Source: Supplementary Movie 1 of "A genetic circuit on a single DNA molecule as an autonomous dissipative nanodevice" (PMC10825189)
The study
The authors fix single DNA molecules to the surface of a microfluidic channel, flow in Escherichia coli cell lysate that can transcribe and translate genes, and film protein synthesis by total internal reflection fluorescence microscopy. There are no living cells. They test whether a gene circuit can run on one DNA molecule.

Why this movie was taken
It films the full circuit with the strong repressor. The DNA encodes T7 RNA polymerase fused to HaloTag (HT-T7 RNAP), which can drive a gene for the repressor dCro fused to GFP; dCro is designed to repress the HT-T7 RNAP gene. Left panel: DNA labelled with fluorescent nucleotides (gray). Right panel: HT-T7 RNAP (magenta), reported by a far-red dye that becomes fluorescent on binding HaloTag. Both panels show the same field, with two DNA molecules. Lysate flows constantly, carrying away released proteins. Images are 4 s apart per colour; the printed clock runs from 00:00:00 to 01:12:16 (h:min:s). Scale bar 2 µm.

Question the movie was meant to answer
Does HT-T7 RNAP signal appear at the DNA molecules, and how does it change over time at each one?

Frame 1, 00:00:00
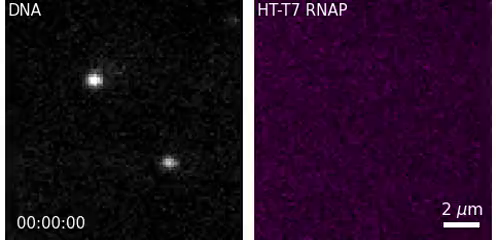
The system is a gene circuit reduced to single DNA molecules fed by *E. coli* lysate. The lysate supplies the polymerase, ribosomes and other factors that express the HT-T7 RNAP gene, with the first transcripts probably made by the bacterial RNA polymerase. In bacterial extracts ribosomes can load onto an mRNA while it is still being transcribed, so a nascent protein can stay tethered to its gene. Once HT-T7 RNAP is complete, it can transcribe the dCro-GFP gene, and dCro should then shut off HT-T7 RNAP synthesis. Flow removes released proteins, so the loop can close only if each protein acts on its own DNA before it is swept away. The movie tests this through the HT-T7 RNAP arm alone; dCro-GFP is not shown.

At time zero the circuit has no detectable output. Two DNA molecules sit about 6 µm apart, far enough to be followed as separate circuits, and one carries more DNA label, which need not mean greater activity. At neither DNA does HT-T7 RNAP rise above the diffuse background. Probably transcription, translation, HaloTag folding and dye binding have not yet yielded a visible protein, although a few molecules could be hidden in the noise.

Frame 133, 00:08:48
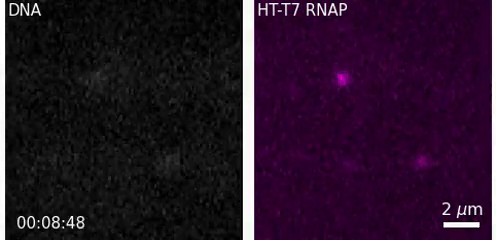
Both genes have now probably been expressed far enough to hold HT-T7 RNAP at their own DNA. Signal settles at the less labelled DNA from 7:44 and at the more heavily labelled one from 8:24, where it is then the stronger. A lag of several minutes fits the speeds measured in *E. coli* lysate, about 10 bp/s for transcription and at least 1 amino acid/s for translation (PMC6700315), for a fusion of more than 1,000 residues. Because flow removes free protein, these molecules are probably tethered as nascent chains through ribosome, mRNA and polymerase, or already bound to the T7 promoter; this signal cannot separate the two, nor show that dCro is being made.

An earlier HT-T7 RNAP signal flashes on the heavily labelled DNA from 1:44 to 2:16 and then leaves it dark for six minutes. A second spot, about 4 µm from the nearest DNA, appears in the same frame and stays until about 8:48. Appearing together, and so early, both are more likely protein or dye that arrived with the lysate than a product of this DNA, though fast synthesis or an unlabelled DNA is possible.

Both DNA labels dim about fourfold within 8 s at 1:44 while the diffuse DNA-channel background doubles. That is too abrupt for bleaching and suggests a shared step, such as lysate arriving or focus moving.

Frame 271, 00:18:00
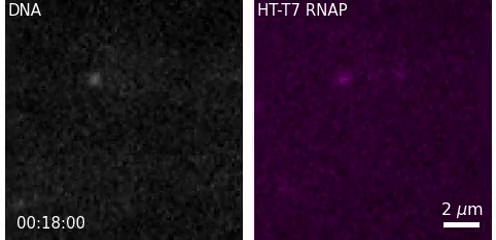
The two DNA molecules now hold HT-T7 RNAP intermittently and out of step, so each circuit probably fires on its own rather than following a shared change in the lysate. The more heavily labelled DNA carries strong signal, with brief blinks, to about 11:50, is dark by 12:32, and shows short pulses from 14:24 to 18:00. Its partner flickers throughout 8:16 to about 15:20, including around 10:24 and 14:24, and has faded to almost nothing by 17:00, where it stays apart from isolated flashes. Focus drift cannot explain this, because one site is often bright while the other is dark, and the heavily labelled DNA itself stays visible while its HT-T7 RNAP is gone.

Two timescales are mixed here. The gaps of minutes probably mark bursts of transcription and translation whose protein is later released and swept away, with dye bleaching adding to the losses. The shorter blinks, in which signal vanishes and returns at similar strength within 8 to 16 s, are too fast for a new fusion protein to be made; protein moving out of the thin illuminated layer on a flexible tether, or dye blinking, is more likely. dCro repression might lengthen the gaps, but this channel cannot show it. The off-DNA signal at 16:32, roughly 3 µm from the nearest DNA, is probably transiently stuck protein.

The stronger DNA label recovers from 9 to 12 min to about a third of its starting level, so its DNA is still in place and part of the earlier dimming was reversible.

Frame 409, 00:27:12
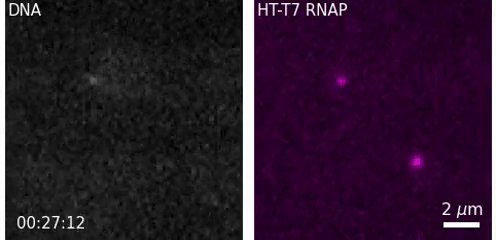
Both circuits have entered a more productive phase, with HT-T7 RNAP held at each DNA more continuously than before. The more heavily labelled DNA jumps from weak to very bright within about 16 s of 18:00, blinks fully off and on until about 19:50, and then holds protein without a break, strongest from 21 to 23 min and fluctuating to 27:12. Its partner is dark until 20:56, gains signal in a single step at 21:04, sags gently to about 25:50, and steps up again from 26:08 to its highest level so far. Stepwise gains at one site that the other does not share argue for local loading, not a shared change in lysate or focus.

The blinks near 19 min remove and restore the whole signal within 8 to 16 s while the DNA label stays visible at the same spot. Synthesis of a new fusion protein should take minutes, so the same complex probably swings out of the thin illuminated layer and back on a flexible tether; dye blinking or protein rebinding is also possible. The stronger, steadier signal later probably reflects several fusion proteins per DNA, perhaps nascent chains on several ribosomes or mRNAs. If dCro is being made, it has not yet imposed lasting silence on either gene.

HT-T7 RNAP also sits about 1.2 µm from the heavily labelled DNA from about 21 to 24:48, then is gone; this is probably released protein stuck to the surface, its source unknown.

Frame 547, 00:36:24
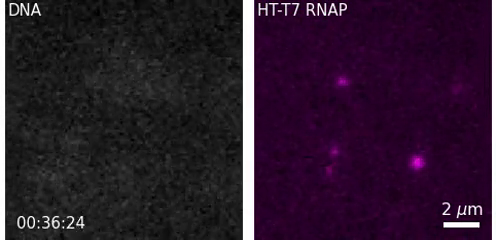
Both circuits are now in continuous expression in this interval: neither DNA goes dark, where earlier each did. Their trends differ. The partner gains HT-T7 RNAP in steps, holding a steady level to about 31 min and then rising to its highest load so far from 33:20 to 36:24. The more heavily labelled DNA peaks between about 30 and 32:30, drops by more than half by 33:20, and stays at a modest level. That drop probably reflects release of several fusion proteins, with some dye bleaching possible, and is not a focus change, because the partner brightens over the same minute. Neither gene shows lasting repression, so any dCro made has probably not stayed on its operator long enough, though HT-T7 RNAP retained on DNA could hide a brief shutdown.

A new off-DNA site, about 4 µm from the heavily labelled DNA, flashes from 30:48 and holds HT-T7 RNAP almost without a break from 33:28 to 36:24. Released protein stuck to the surface could explain it, and so could a DNA without visible label.

The remaining DNA label, still visible at about 31 min, fades from view by about 37 min while HT-T7 RNAP stays compact at the same sites. Each recovery of the label has been weaker than the last, which favours bleaching over defocus or DNA loss.

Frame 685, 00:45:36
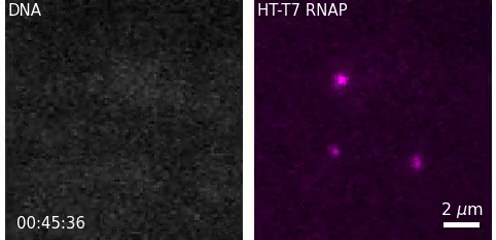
The two circuits diverge: the more heavily labelled DNA becomes pulsatile while its partner keeps a continuous HT-T7 RNAP load. The heavily labelled DNA empties at 37:12, flashes back brightly from 38:16 to about 39:04, and is then faint or dark for about 3.5 min. From 42:40 it blinks repeatedly between near-nothing and bright, reaching its full brightness for single frames such as 44:16, and from 45:20 it holds a strong signal. Its partner weakens briefly at about 38:00 and again from 39 to 40 min but never goes dark, so shared lysate or focus changes cannot explain the gaps.

The quiet spell could reflect dCro repression followed by escape, but a random pause between bursts fits too. Full brightness gained or lost within 8 s is too quick for protein synthesis. Several proteins on one flexible complex, moving in and out of the thin illuminated layer, would produce it, as would a complex that detaches and rebinds; some of the dark frames may therefore hide a loaded gene rather than report a silent one.

The spot about 4 µm from the heavily labelled DNA also persists at one place with fluctuating brightness, which makes brief sticking less likely; an unlabelled DNA or a repeatedly sticky patch is possible.

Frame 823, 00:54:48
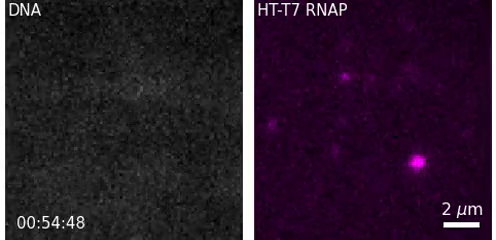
The two circuits swap roles: the heavily labelled DNA falls to near silence, while its partner builds up the largest sustained HT-T7 RNAP load it has shown. The heavily labelled DNA stays bright, with dips, until 48:24, then loses its signal within 8 s. A weak remnant returns from 48:48 to 49:52, and the site is almost empty from 50 to 53:36. So abrupt a loss fits a loaded complex leaving as a unit, or swinging out of the illuminated layer, better than proteins released or bleached one at a time. A weak signal appears from 53:44, but about 0.3 µm from the original site. It could be protein on a flexible mRNA or DNA tether, or stuck nearby, so it does not show that the gene has restarted at its old position.

The partner brightens from 48:16 and stays so bright that the display is often at its ceiling after 52 min, so synthesis probably outpaces release there, perhaps through several ribosomes or mRNAs. A stable, retained complex would look similar. The silent site fits dCro repression or a pause between bursts, but the partner shows no sign of shutdown.

The spot 4 µm from the heavily labelled DNA has stayed in place for about 20 min with fluctuating brightness, which favours a replenished source such as an unlabelled DNA, though a sticky patch remains possible.

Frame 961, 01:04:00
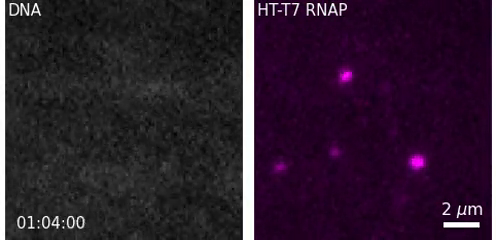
HT-T7 RNAP builds up again beside the heavily labelled DNA, but mostly not at its original site, while the partner keeps a high load. From 55:52 to about 1:03 the recovering signal peaks about 0.35 µm from where this DNA and its earlier bursts lay, while the partner and the off-DNA spot have not moved. It rises through 58 to 59 min, is strong near 1:00:56 and dips at about 1:02:24 to 1:03. The original position stays almost empty until about 1:03:20, when the signal stretches to span both places. The DNA may have re-anchored, a loaded mRNA complex may extend from it, or protein may have stuck nearby. If the signal is off the gene, the silence that began near 50 min lasted about 13 min, which would fit dCro repression or a long pause; if the DNA itself moved, the gene resumed by about 56 min.

The partner dips to less than half several times between about 57 and 58:30, never going dark, and recovers within tens of seconds. That is faster than new fusion proteins should be made, so movement of a flexible complex out of the thin illuminated layer, or rebinding, explains it better than resupply by translation.

The spot 4 µm from the heavily labelled DNA is present throughout. A separate signal about 3 µm from that spot, seen from 1:02:32 to 1:04:00, is probably stuck protein.

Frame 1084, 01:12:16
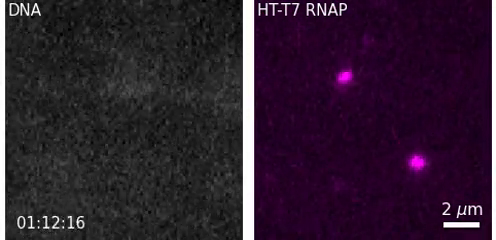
Both sites end the movie loaded with HT-T7 RNAP, which neither loses in this interval. At the heavily labelled DNA the signal is now elongated, covering both its original position and the place about 0.35 µm away that filled earlier. Protein has therefore reappeared at or near the original position, probably because the gene is being expressed again, while the second load is retained beside it. This site is near the display ceiling for most of 1:04 to 1:12, so its smaller fluctuations cannot be ranked; it is smaller at 1:12:16. The partner stays at the ceiling too, with one brief drop to about half near 1:11:44 that recovers within 16 to 24 s, too fast for resynthesis. The two DNAs thus differ in history, one pulsing and one accumulating, although they sit in the same lysate.

After 72 min, neither gene has been silenced for good. Constant loss of dCro to flow could explain this, but without the dCro-GFP signal or a repressor-free control, the pulses cannot be told apart from ordinary bursts. HT-T7 RNAP retained on the DNA could also mask a late shutdown.

The spot 4 µm from the heavily labelled DNA disappears at 1:09:12 after more than half an hour. It goes from its usual level to background within about 20 s, which fits detachment of the complex or stuck protein better than a gene gradually switching off. The signal 3 µm from it is gone by 1:06:40, as expected for transient sticking.

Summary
Lysate expresses HT-T7 RNAP from single surface-fixed DNAs. The polymerase should transcribe dCro-GFP, whose product should shut off the HT-T7 RNAP gene. Flow removes free protein, so signal on DNA probably marks nascent protein tethered through ribosome and mRNA, or polymerase bound to its promoter.

Neither DNA had detectable product at 0:00. A brief signal on the more heavily labelled DNA at 1:44 to 2:16 probably came with the lysate. HT-T7 RNAP then appeared at the partner from 7:44 and at the heavily labelled DNA from 8:24, and came and went out of step. From about 21 to 37 min both held protein without a break. The heavily labelled DNA then pulsed: empty at 37:12, bright at 38:16 to 39:04, mostly faint until it began blinking on at 42:40, bright from 45:20 to 48:24, and nearly empty from 50 to 53:36. Later signal there first built up about 0.35 µm away and covered the original position again from about 1:03:20. Its partner gained protein in steps from 21:04 and never went dark again. The DNA label bleached from view by about 37 min, so later sites are identified by their original positions.

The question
Yes: HT-T7 RNAP appears at both DNA molecules, absent at 0:00 and settled by 8:48. The movie answers this part clearly. The time courses differ: the heavily labelled DNA is pulsatile, and its partner, intermittent until 21 min, then accumulates. At 18:00 only the heavily labelled DNA carries signal; at 36:24 both do, with the partner brighter; at 54:48 the partner is very bright and the other weak; at 1:12:16 both are bright, near the display ceiling.

Whether dCro causes the pulses is not answered. dCro-GFP is not shown, there is no repressor-free control, and release, bleaching, tether motion and ordinary bursting could give similar gaps. In the companion movie with a weaker repressor, four of five DNAs come to hold a lasting load while one stays intermittent for most of the film, so pulsing alone does not prove strong repression. Neither site is silenced permanently.

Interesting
1. From about 54 min HT-T7 RNAP at the heavily labelled DNA lies 0.3 to 0.35 µm from the original site, while the other spots stay in place; from about 1:03 both positions are filled. The DNA or expression complex may have re-anchored, or protein may have stuck nearby. Confidence is high for the shift, low for the cause. It matters because the gene's silence lasted about 4 min if the DNA moved, but about 13 min if it did not. Test: a bleach-resistant DNA label, then DNase.

2. Whole signals vanish and return within 8 to 16 s, most clearly at 18:40 to 20 min with the DNA still visible. At lysate speeds of about 10 bp/s and at least 1 amino acid/s (PMC6700315), new synthesis should take minutes, so one flexible complex may be leaving and re-entering the illuminated layer, or dyes may blink. Confidence is high for the blinks, low for the cause. Test: vary the illumination depth and tether length, and add a second label to the mRNA.

3. Both sites carry larger loads late than early. Ribosomes and mRNAs may accumulate on each DNA, or fusion protein may aggregate there and mask repression. Confidence is high for the trend, low for the cause. Test: add puromycin, which should release nascent chains but not aggregates, and count molecules by bleaching steps.

4. A site about 4 µm from the heavily labelled DNA holds HT-T7 RNAP almost continuously from 33:28 to 1:09, without visible DNA label. An unlabelled DNA or a sticky patch could explain it; confidence is low. Test: stain DNA at the end and film a DNA-free surface receiving HT-T7 RNAP.

